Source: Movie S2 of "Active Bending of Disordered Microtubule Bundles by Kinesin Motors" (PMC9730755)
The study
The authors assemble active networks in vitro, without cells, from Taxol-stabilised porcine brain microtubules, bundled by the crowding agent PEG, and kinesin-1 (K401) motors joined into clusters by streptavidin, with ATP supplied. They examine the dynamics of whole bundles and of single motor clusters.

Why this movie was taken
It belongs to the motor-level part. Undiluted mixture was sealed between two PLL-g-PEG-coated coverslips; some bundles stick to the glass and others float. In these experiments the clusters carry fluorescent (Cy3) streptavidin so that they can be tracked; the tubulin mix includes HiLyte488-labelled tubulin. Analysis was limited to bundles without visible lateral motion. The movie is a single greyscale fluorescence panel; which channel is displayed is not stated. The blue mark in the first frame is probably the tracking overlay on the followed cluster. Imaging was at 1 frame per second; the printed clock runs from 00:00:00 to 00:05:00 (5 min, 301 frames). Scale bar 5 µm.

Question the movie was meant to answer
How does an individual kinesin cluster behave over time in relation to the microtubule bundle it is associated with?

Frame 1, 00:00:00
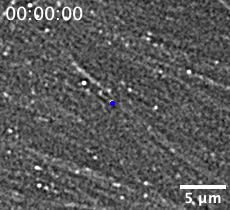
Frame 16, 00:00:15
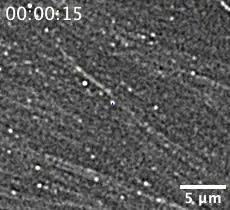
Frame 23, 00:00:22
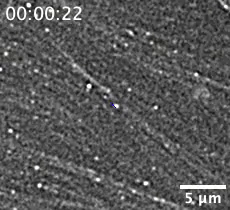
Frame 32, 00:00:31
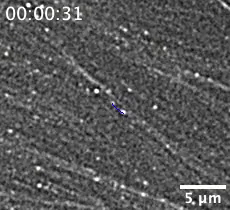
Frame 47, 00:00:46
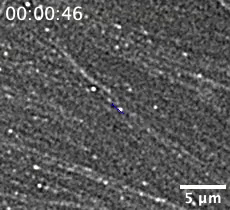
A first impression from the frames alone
Three clusters micrometres apart stall, burst and reverse in lockstep, so the tracked trace probably reports a sliding filament and not one cluster's stepping. Seen: both bright puncta make the same forward and backward moves to the second (18-25, 36-38, 58-59, 66-91 s) with spacing held, while adjacent puncta stay fixed. Established: kinesin-1 steps only toward the plus end, so one cluster on one microtubule cannot produce this reversing trace. Inference: the clusters are passengers on one bidirectionally driven microtubule or locked group. Single-cluster trajectories in such bundles would then measure filament tug-of-war, not motor walking.

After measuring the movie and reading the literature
Tracked motor cluster rides a shared moving carrier
In one of the paper's three example movies, the motor cluster said to walk and then detach moves back and forth in exact step with two neighbours up to 3.7 µm away, so its path records the motion of a shared stiff carrier, probably a microtubule or small microtubule bundle that was not itself seen, and cannot be read as its own independent walking.

What could not be shown comes first. The carrier proposed here was never seen: the movie has one channel, and no labelled filament end moves with the puncta. The tracked clusters of the two other movies show no such partner.

A cluster walking alone should move independently of clusters micrometres away. The one marked in Movie S2 does not. It, a brighter companion and a dim punctum between them move as a set, past puncta that stay still and others that walk alone. With the overlay masked and poor fits dropped, the two bright puncta stay 3.667 µm apart (SD 0.029 µm) while their shared position varies by 0.70 µm SD. Steps correlate at 0.975, and 16 of 16 larger steps agree in direction; without the exclusions the correlation is 0.62. All nine forward and backward segments match. The dim punctum keeps its place in the companion's frame to the end. Drift is negligible, and a static punctum is uncorrelated.

The ending reads differently too. The trio dashes about 2.1 µm together; the overlay stops during the dash, at frame 90. The cluster stays visible in its locked position to frame 94 and is gone at 95. The other two shuttle on, at up to 0.65 µm/s either way. The loss is real, but detachment and bleaching cannot be separated.

Rigid coupling in this trio is seen. That the carrier is a microtubule or small sub-bundle is inferred, and what drives it is untested. The first reader's 'one microtubule' tug-of-war is too specific: kinesin-1 on a fixed matrix pushes a given microtubule only one way (established knowledge), so reversals suggest an antiparallel mini-bundle, clusters walking on tracks of both polarities, or moving tracks.

The reach is narrow: 1 of 3 tracked clusters. A test that finds the S2 companion (z 6.4 against 3.1-3.8 for shuffled paths) finds nothing above chance in S1 or S3, though tracking there was less complete, especially during S3's reversal. One other co-moving pair in S1 and two close pairs in S2 were confirmed by kymograph.

The paper calls S2 detachment after walking, explains reversals by filament switching, and does not mention the lockstep. The nearest opened paper shows filaments changing direction often in 1% PEG with kinesin-14; cargo riding moving microtubules has been proposed in cells. What remains new is one measured case in kinesin-1 bundles, and a caution about reading such tracks.

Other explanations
1. Independent clusters walking and switching tracks (the paper's model): contradicted for this trio by separation SD 0.029 µm and step r 0.975; <1% here. Not contradicted for the S1 and S3 clusters.
2. Stage drift or registration: drift ≤0.15 px, static puncta in the same field; <1%.
3. Overlay or tracking artefact: the companion carries no overlay and raw kymographs show the lockstep; <1%.
4. A large part of the bundle sliding axially: static puncta in the same strip and an unrelated adjacent lane argue against it, but some of those puncta may be stuck to the glass; ~8%.
5. Ghost images of one spot: differing brightness and permanent loss of one while two continue argue against; <2%.
6. Clusters joined by an aggregate and not a filament: must be rigid over 3.7 µm along the bundle; ~4%.
7. Elastic recoil in some bursts: not tested; concerns the drive, not the coupling.

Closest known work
Nearest opened: PMC11268426, kinesin-14 bundles with tracer microtubules; in 1% PEG individual filaments change speed and direction often. Same: back-and-forth filament motion in PEG bundles. Differs: kinesin-14, filaments labelled, no motor clusters followed as passengers.
PMC13015778 (opened): hypothesis that cargoes co-migrate with moving microtubules in cells. Same: passenger idea. Differs: cells, no kinesin clusters in bundles. It cites Kulić et al. 2008 (PMC2481308), which could not be opened; my memory that it reports organelles carried by moving microtubules is unverified.
PMC10662051 (abstract only): vesicles reversing under opposing motors. Differs: dynein plus kinesin-3.
PMC6904222 (abstract only): asymmetric kinesin-1 tug-of-war. Differs: gliding assay, no linked clusters.
From memory, not found: antiparallel microtubule doublets switching direction on kinesin-1 (Leduc et al. 2010).
Left as new: one measured case of kinesin-1 clusters moving as a fixed-spacing set, in a movie presented as single-cluster walking.

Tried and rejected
Free tracking of the dim punctum jumped onto the companion. A second static control (155,107) drifted off its spot (SD 1.84 µm) and was not used. A filament end moving with the trio: not found. Automatic pair search: 6 of 1853 pairs in S2, 2 of 4194 in S1 and 3 of 453 in S3 have step r >0.6, but these include scale-bar and text artefacts and some changing separations; only two further S2 pairs (0.77 and 0.86 µm) and one S1 pair were checked by kymograph. In the S2 map the bright adjacent streak ranks second, above the dim punctum, which is seen by eye only. The idea that TrackMate's 2-pixel link limit cut the track at the dash was not pursued: original pixel size unknown. Last literature search refused, none left.

